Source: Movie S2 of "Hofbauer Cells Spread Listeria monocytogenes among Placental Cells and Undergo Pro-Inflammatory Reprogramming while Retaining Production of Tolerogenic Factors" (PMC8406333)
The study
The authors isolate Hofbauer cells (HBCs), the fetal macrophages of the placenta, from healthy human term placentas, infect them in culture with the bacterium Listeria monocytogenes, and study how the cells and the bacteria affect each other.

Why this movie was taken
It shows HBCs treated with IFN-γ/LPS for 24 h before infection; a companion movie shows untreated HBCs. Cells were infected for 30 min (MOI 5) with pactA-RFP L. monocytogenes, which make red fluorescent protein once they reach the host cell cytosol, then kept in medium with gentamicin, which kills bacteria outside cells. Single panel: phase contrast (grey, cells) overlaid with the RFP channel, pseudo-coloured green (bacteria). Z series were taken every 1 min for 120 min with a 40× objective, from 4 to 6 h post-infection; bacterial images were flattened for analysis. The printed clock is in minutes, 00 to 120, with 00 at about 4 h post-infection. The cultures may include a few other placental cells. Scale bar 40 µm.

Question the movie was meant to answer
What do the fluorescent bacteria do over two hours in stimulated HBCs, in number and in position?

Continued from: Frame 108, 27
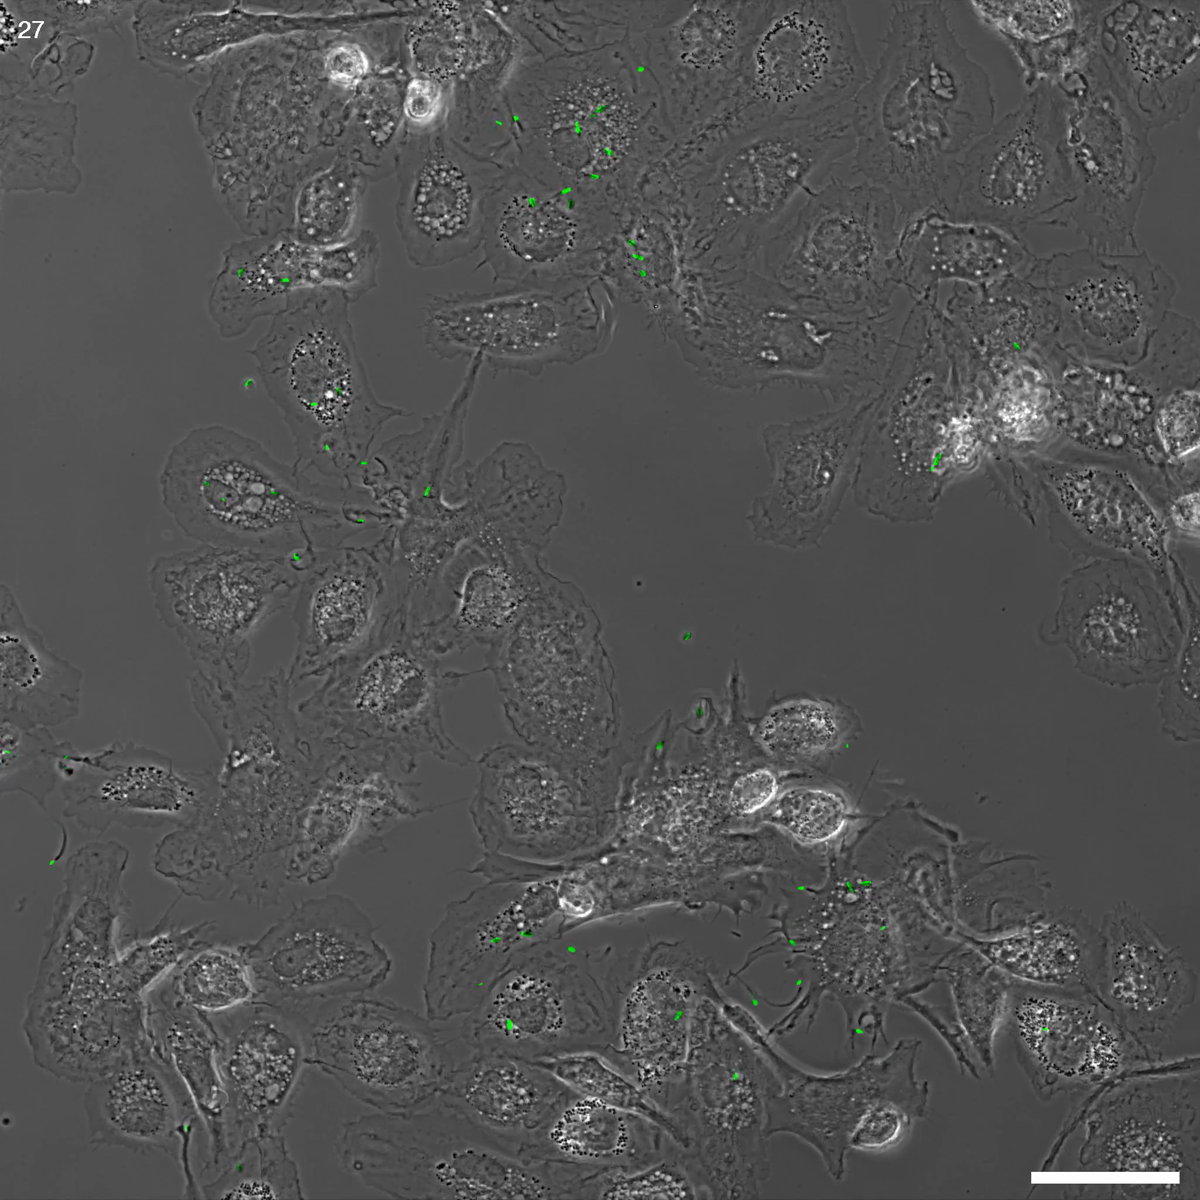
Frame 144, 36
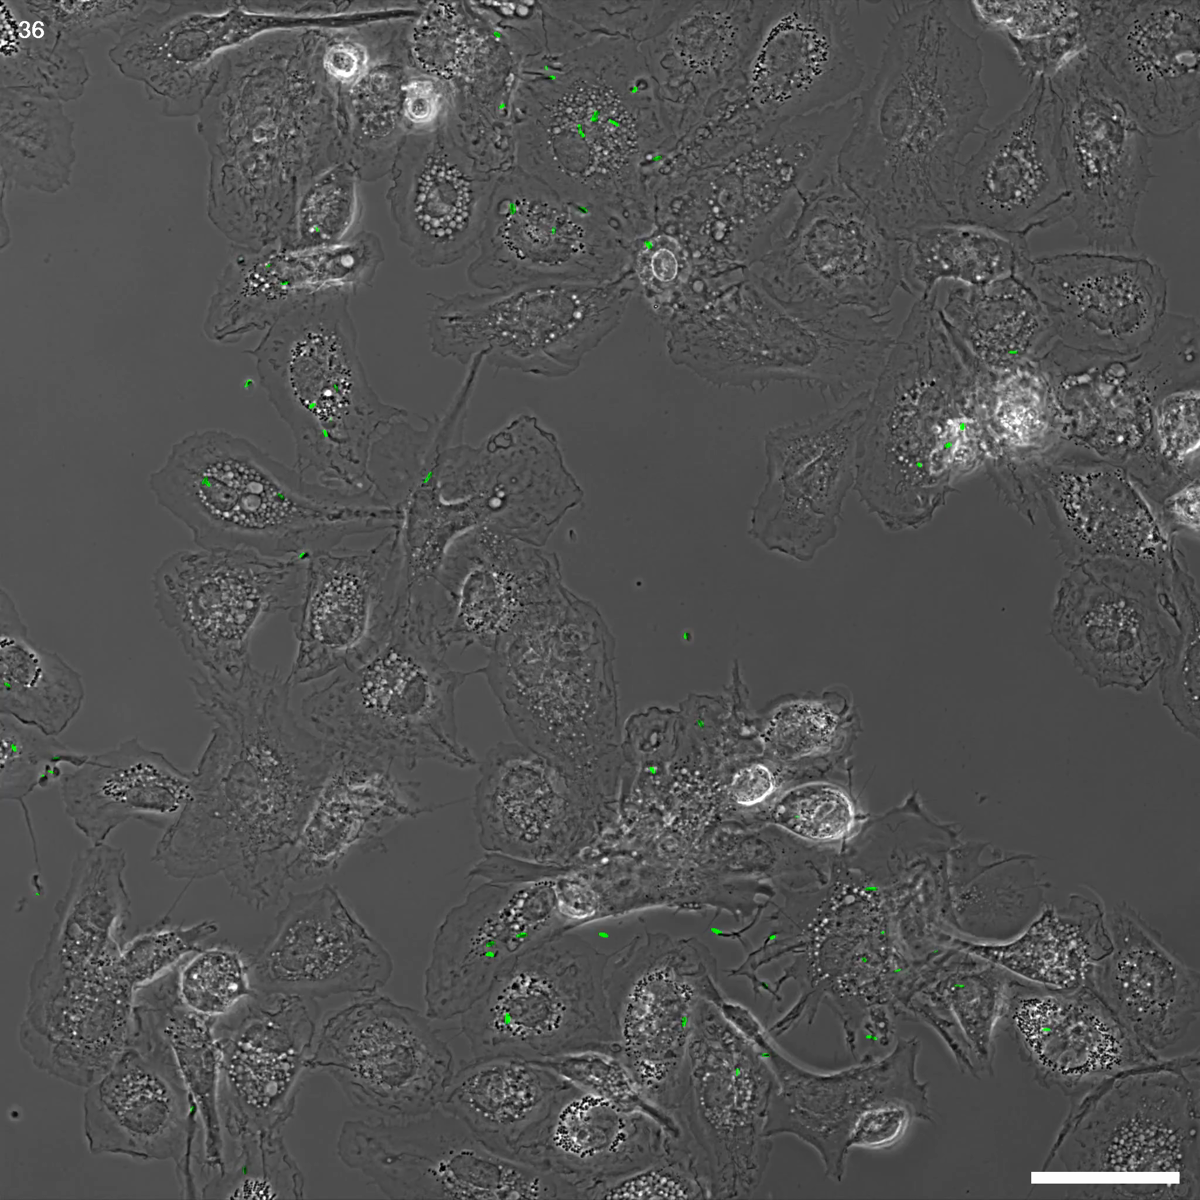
Export of *Listeria* continues, and the protrusions look short-lived and repeated. From the rounded cell that exported earlier, a rod leads another curved filament outward at about 4-8 µm per minute around clock 28-30. The filament is gone about a minute later and a rod then shows inside that cell, so retraction may have pulled it back, though it could be a different bacterium. The bright right-hand cluster also pushes out a rod on a dark stalk at 29-30. In the lower gap, rods from the broad cell touch the cell below, one at its upper edge from 28-29 and one at its corner at 34 that swings back within a minute. The far-left stalk is now about 25-30 µm long, with a thin thread behind a short thick segment and a rod at its tip, as if most of the actin lies just behind the bacterium.

Rods now lie over the neighbour to the right of the lower-right broad cell, where none was visible at 27. Transfer is plausible, but overlap remains possible. The rod that reached the cell below the left-hand cell stays at that cell's upper edge.

The elongated upper-group cell that had gained rods contracts into a compact, phase-bright body at 29-31 and stays rounded, qualifying my view that infection leaves hosts undisturbed. It may be detaching, dying or only temporarily rounded. Rod numbers still show no clear rise.

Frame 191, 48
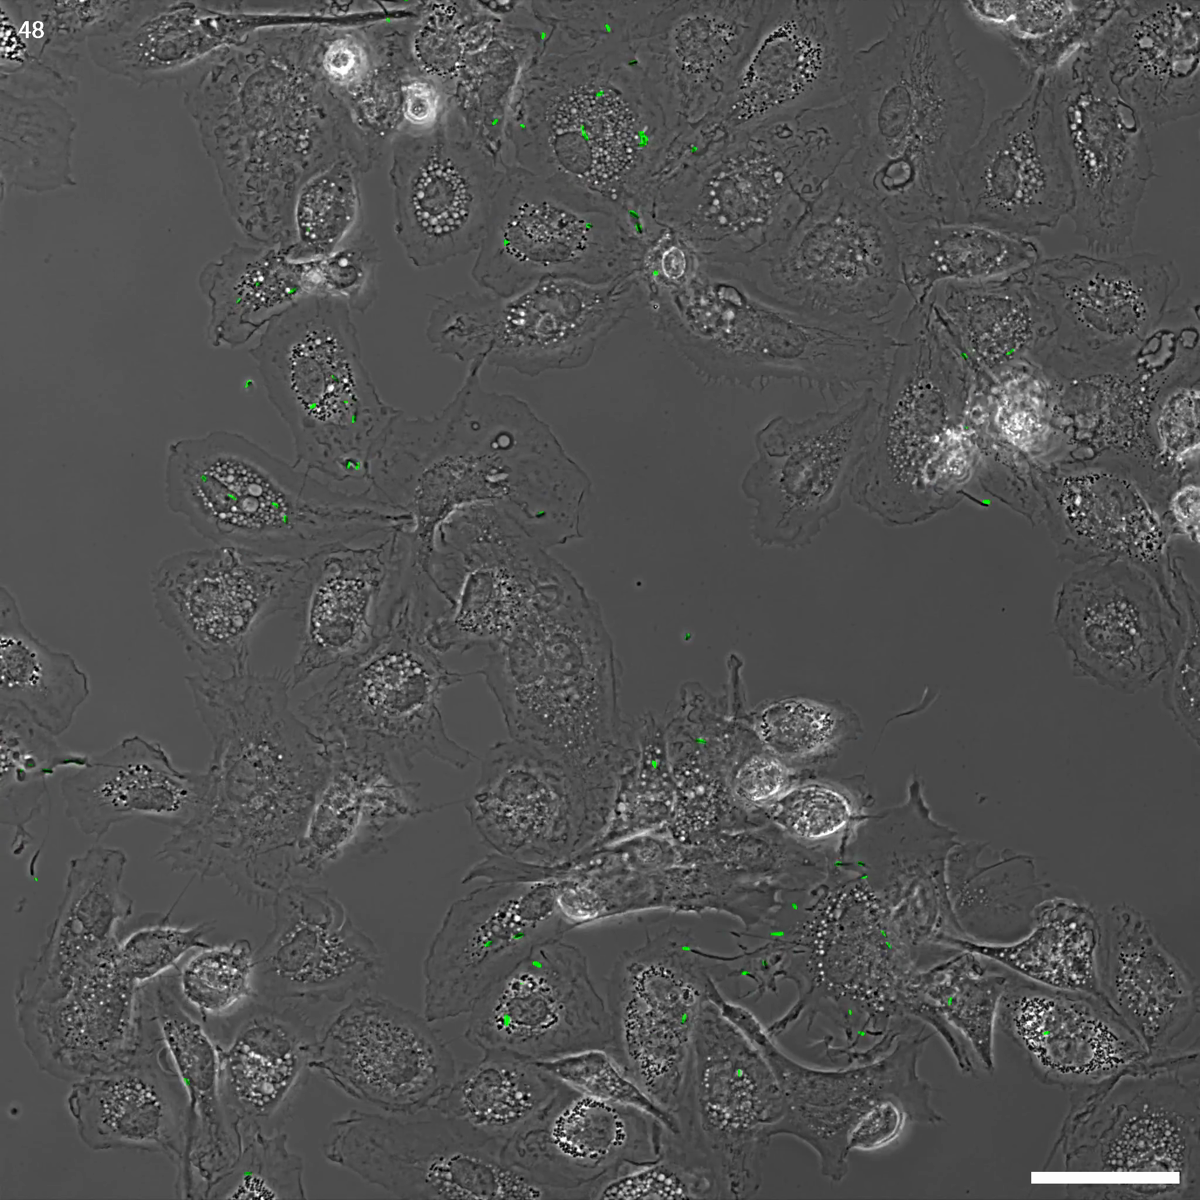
Primed Hofbauer cells now push bacterial protrusions out fast and then let them fall back. The rounded exporter above the lower-right broad cell extends an RFP-positive rod on a dark stalk twice, around clock 38-39 and 46-47. Each time the rod gains about 13 µm in the fastest minute and ends roughly 30 µm out. The thick dark segment behind the rod is probably its actin tail, and a thin thread, probably a membrane tether, still joins it to the cell at 39-41. The rod is lost from view at 40 and again at 48 while its stalk remains, so focus loss is a simple explanation. The first stalk bends back beside the cell by 42. Shedding is therefore not shown here, and my suggestion that this cell retracts its protrusions still stands.

At the far-left cell, the first stalk shortens and branches. By 48 a second rod, with its own thick tail and thin thread, lies beside dark pieces of the older one.

The bright right-hand cluster exports again, with rods on dark stalks over bare substrate at 42-43 and 48; the rods clustered there at 36 are no longer visible. In the lower gap, a long tail places its rod against the cell below around 39, but uptake remains unproven.

The left-hand elongated cell shows more rods than at 36, through growth, transfer or new reporter expression. Elsewhere there is no clear increase.

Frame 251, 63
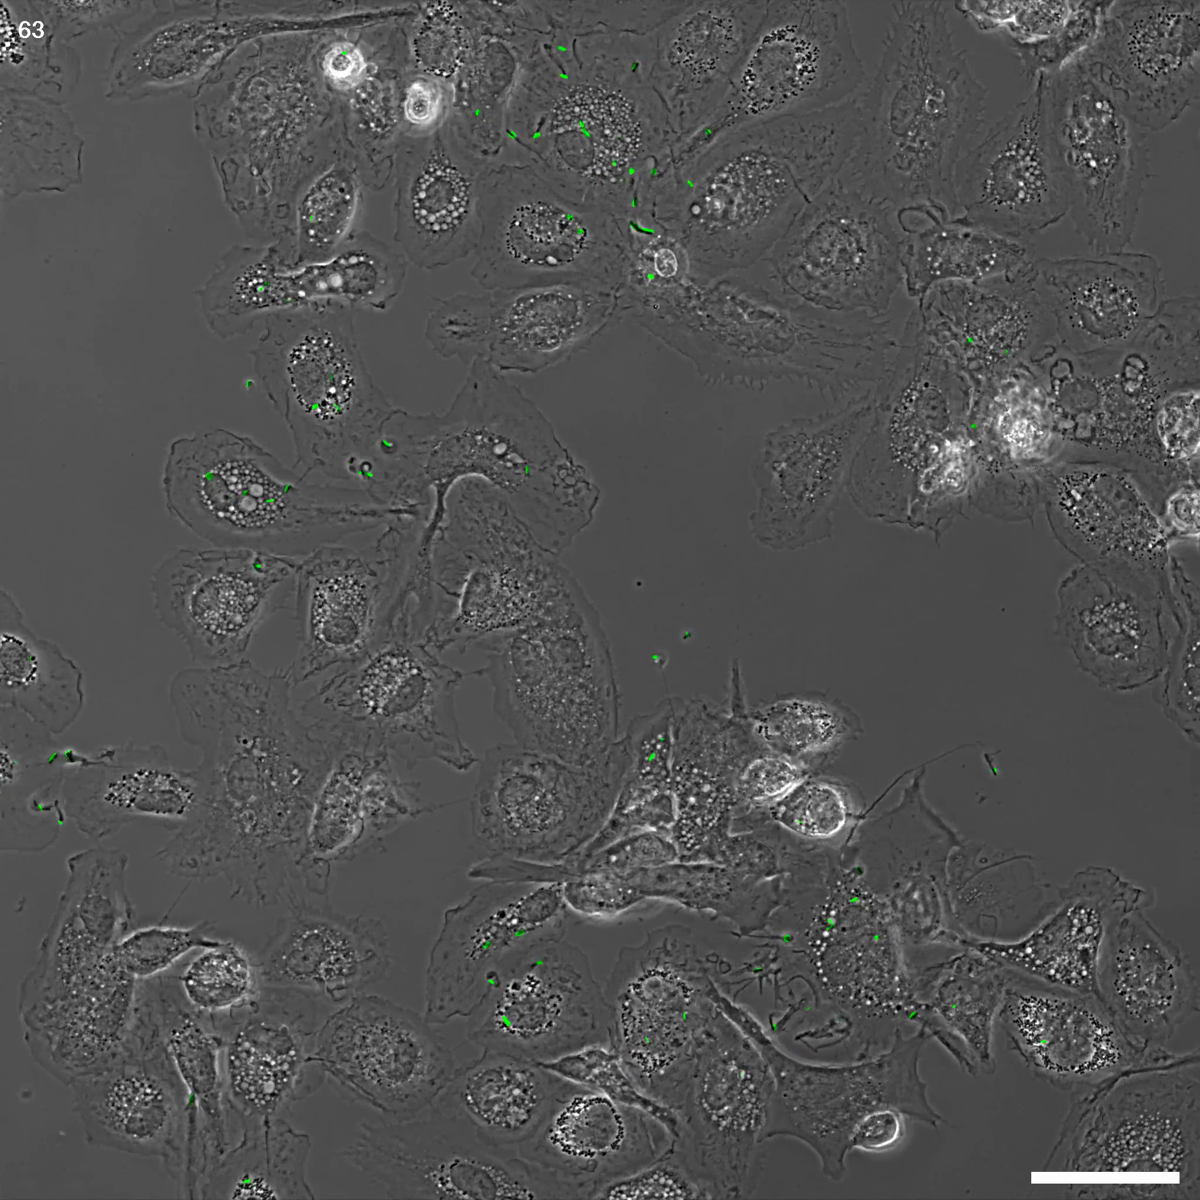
The exporter's protrusions behave as tethered, recoverable structures. At 49-50 the rod that vanished at 48 is visible again with its stalk and swings back to the cell margin. A new protrusion follows: an RFP-positive rod advances in uneven steps, at up to about 9 µm per minute around clock 55-58, with a dark stalk behind it. By 63 the rod lies about 40 µm out. A thin thread still runs from the cell almost to the stalk, so there is no clear release. Membrane around the rod could shield it from gentamicin, but this is not tested.

The vesicle-rich cell nearby also exports a rod; its tail has largely collapsed by 63, with a thread still linking it to the host. At the bright right-hand cluster, a rod lies beside the stalk at 51, is back at its tip at 53, and a tailed rod runs along a spread cell's edge at 58-60 before vanishing. Recapture is possible, as is a second bacterium.

The cell below the left-hand cell, touched by an exported rod since 27, is contacted again at 46 and 52, and a rod sits in its upper margin at 58-63, plausibly by transfer. The left-hand cell itself now shows about five rods.

Across the field, separate RFP-positive bodies number nearly 70, against about 43 at the start. Total RFP area has not risen, so much of this is probably clumps coming apart, with growth limited to some cells.

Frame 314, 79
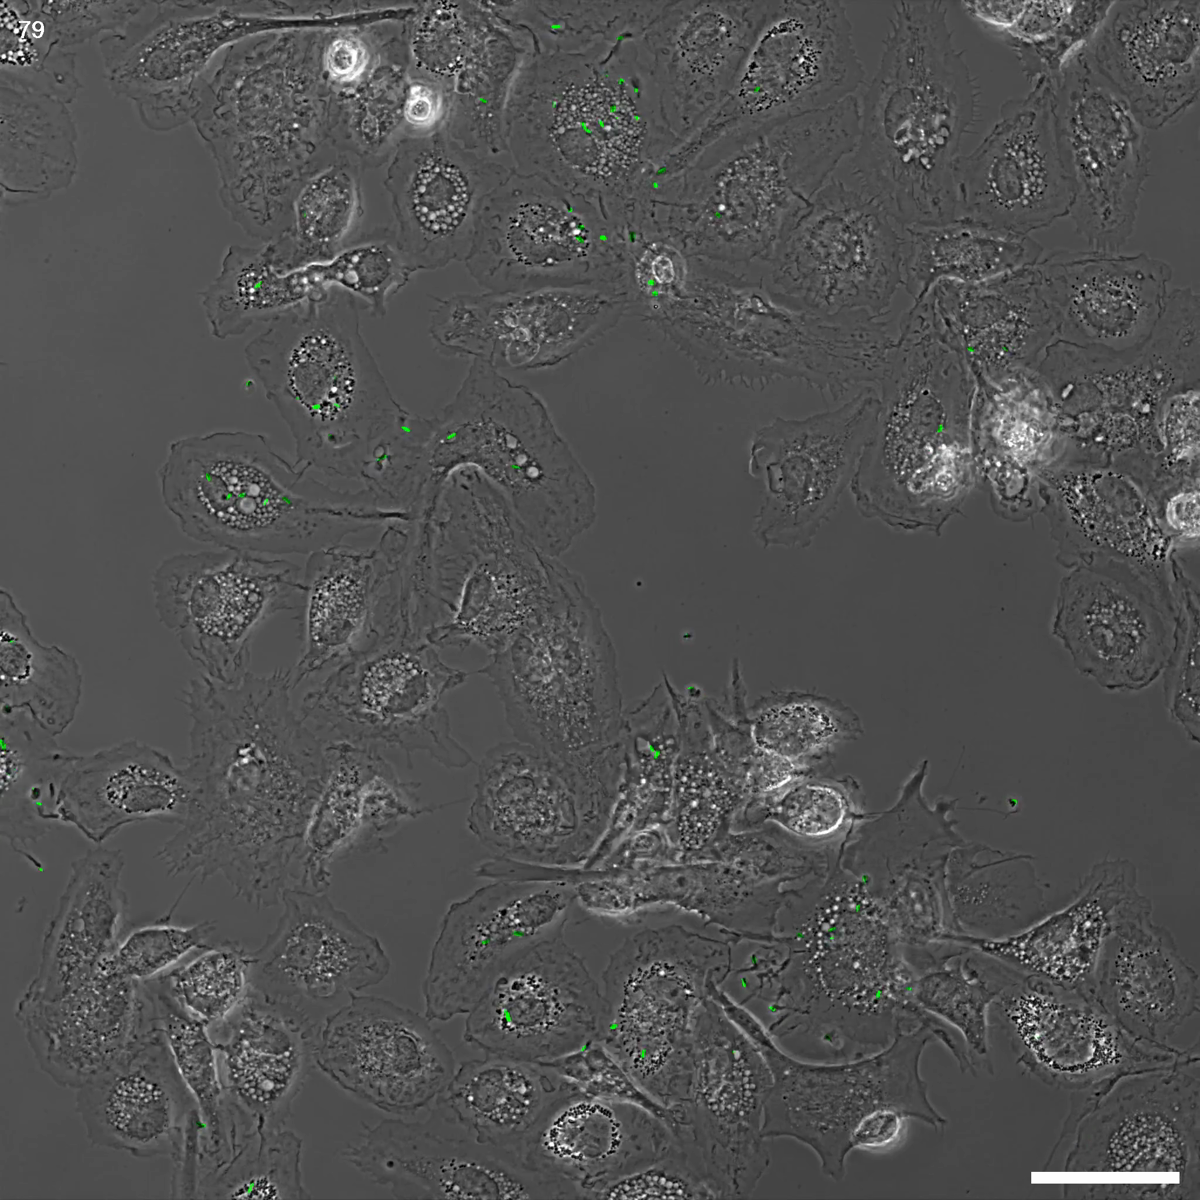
Exported *Listeria* now seem limited by the mechanics of their protrusions, while others are delivered into neighbours. The rod sent out by the rounded exporter makes little further outward progress. Its stalk instead bends and swings through roughly 15-20 µm until about clock 73, then partly back, as a flexible, loosely held protrusion would. A thread still reaches toward the cell at 65-68; by 71 the link is no longer visible, and breakage or loss of focus could explain that.

The clearest delivery is in the upper group. From the broad cell's side, a rod leads a straight dark tail about 15 µm long into the cell to its right at 75, at about 5 µm per minute. By 78-79 it rests beside that cell's nucleus and moves with the cell's vesicles, while the empty tail fades behind it. This fits transfer well, although overlap cannot be formally excluded.

The vesicle-rich cell's exported rod ends beside that cell's advancing, spiky margin, so recapture is possible. A far-left cell drives a fresh rod outward on a curved stalk. On the left, rods lie over the large vacuolated neighbour, and the rod in the cell below the left-hand cell appears nearer the nucleus by 78.

The upper broad cell's centre holds more rods, but redistribution could explain this without growth. Hosts keep ruffling and turning over vacuoles.

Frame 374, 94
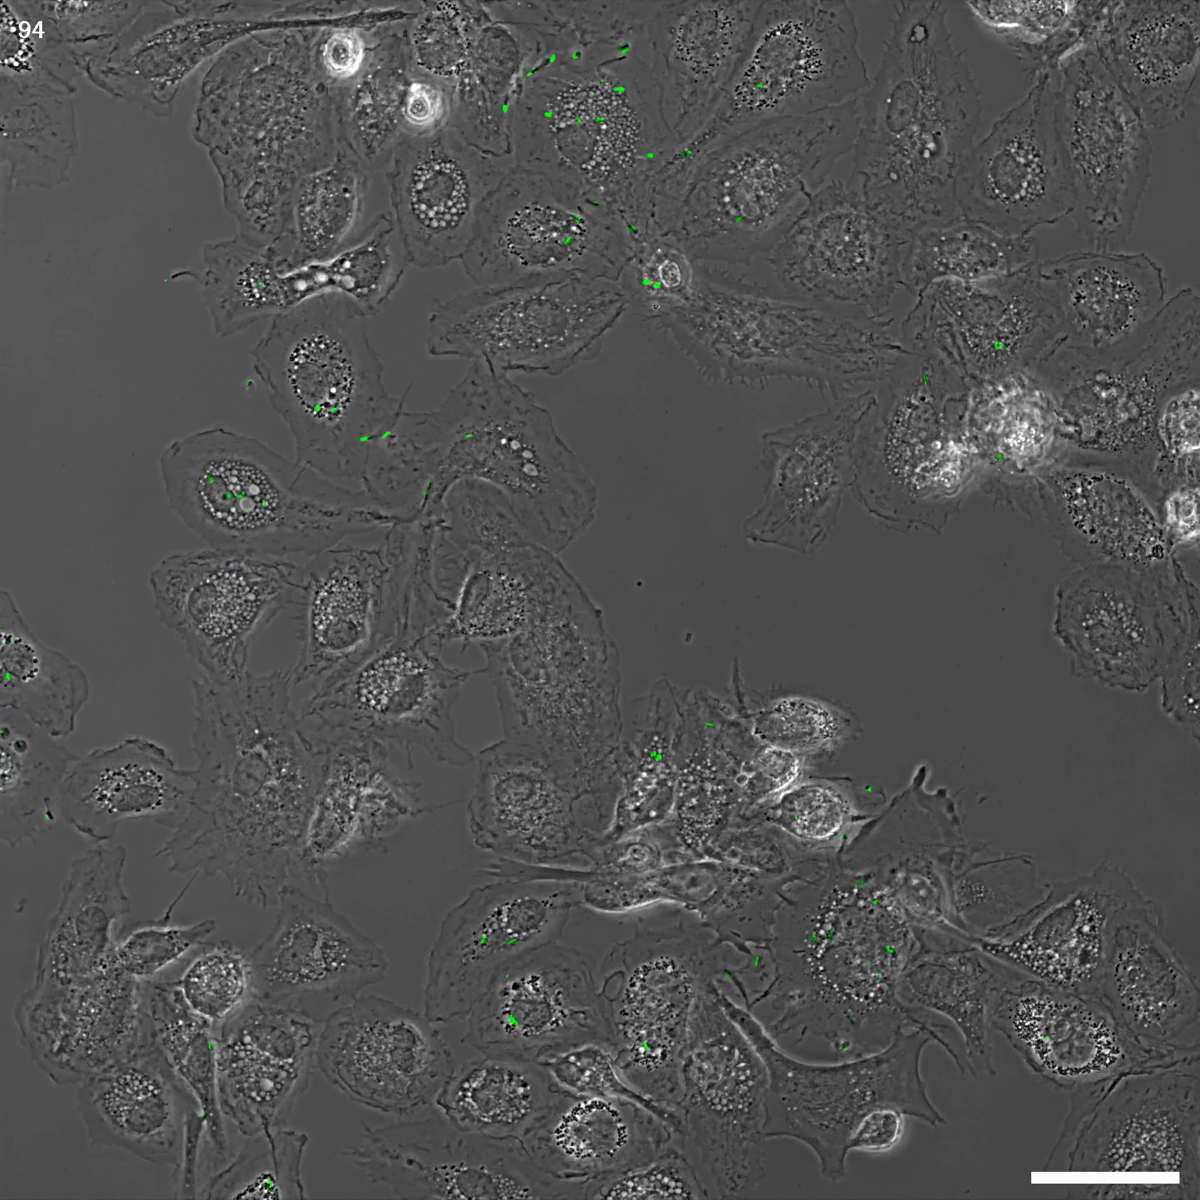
The primed Hofbauer cells are still exporting *Listeria*, but exported bacteria can also travel back. Beyond the rounded exporter, the stranded rod becomes two separate RFP-positive bodies by clock 84. Division could explain this, as could the parting of two overlapping bacteria. One then moves inward about 28 µm between 87 and 91, passing the spiky neighbour's margin and crossing its lamella to the exporter's edge. At 8-13 µm per minute this is as fast as outward export, so a retracting tether or renewed propulsion inside the neighbour are both possible. The other is lost from view after 89. From 92 a rod sits at the exporter's margin, and by 94 one is outside again beside it.

On the left, a rod waits where the left-hand cell narrows into its thin process. At 90-93 two small RFP-positive bodies run along that process, covering about 30 µm in three minutes, and stop over the large vacuolated neighbour, with a dark tail behind them at 93. This is another strong case for spread.

In the cluster to the exporter's left, a rod-bearing tip withdraws about 10 µm toward its host between 79 and 91, showing that protrusions can retract. The small vacuolated cell at upper left has a new rod-tipped stalk, while the far-left curved stalk has gone.

Rods in the upper broad cell have moved from its centre back to its margins, so the crowding at 79 probably reflected redistribution. Separate rods in the upper group are now more numerous than at the start.

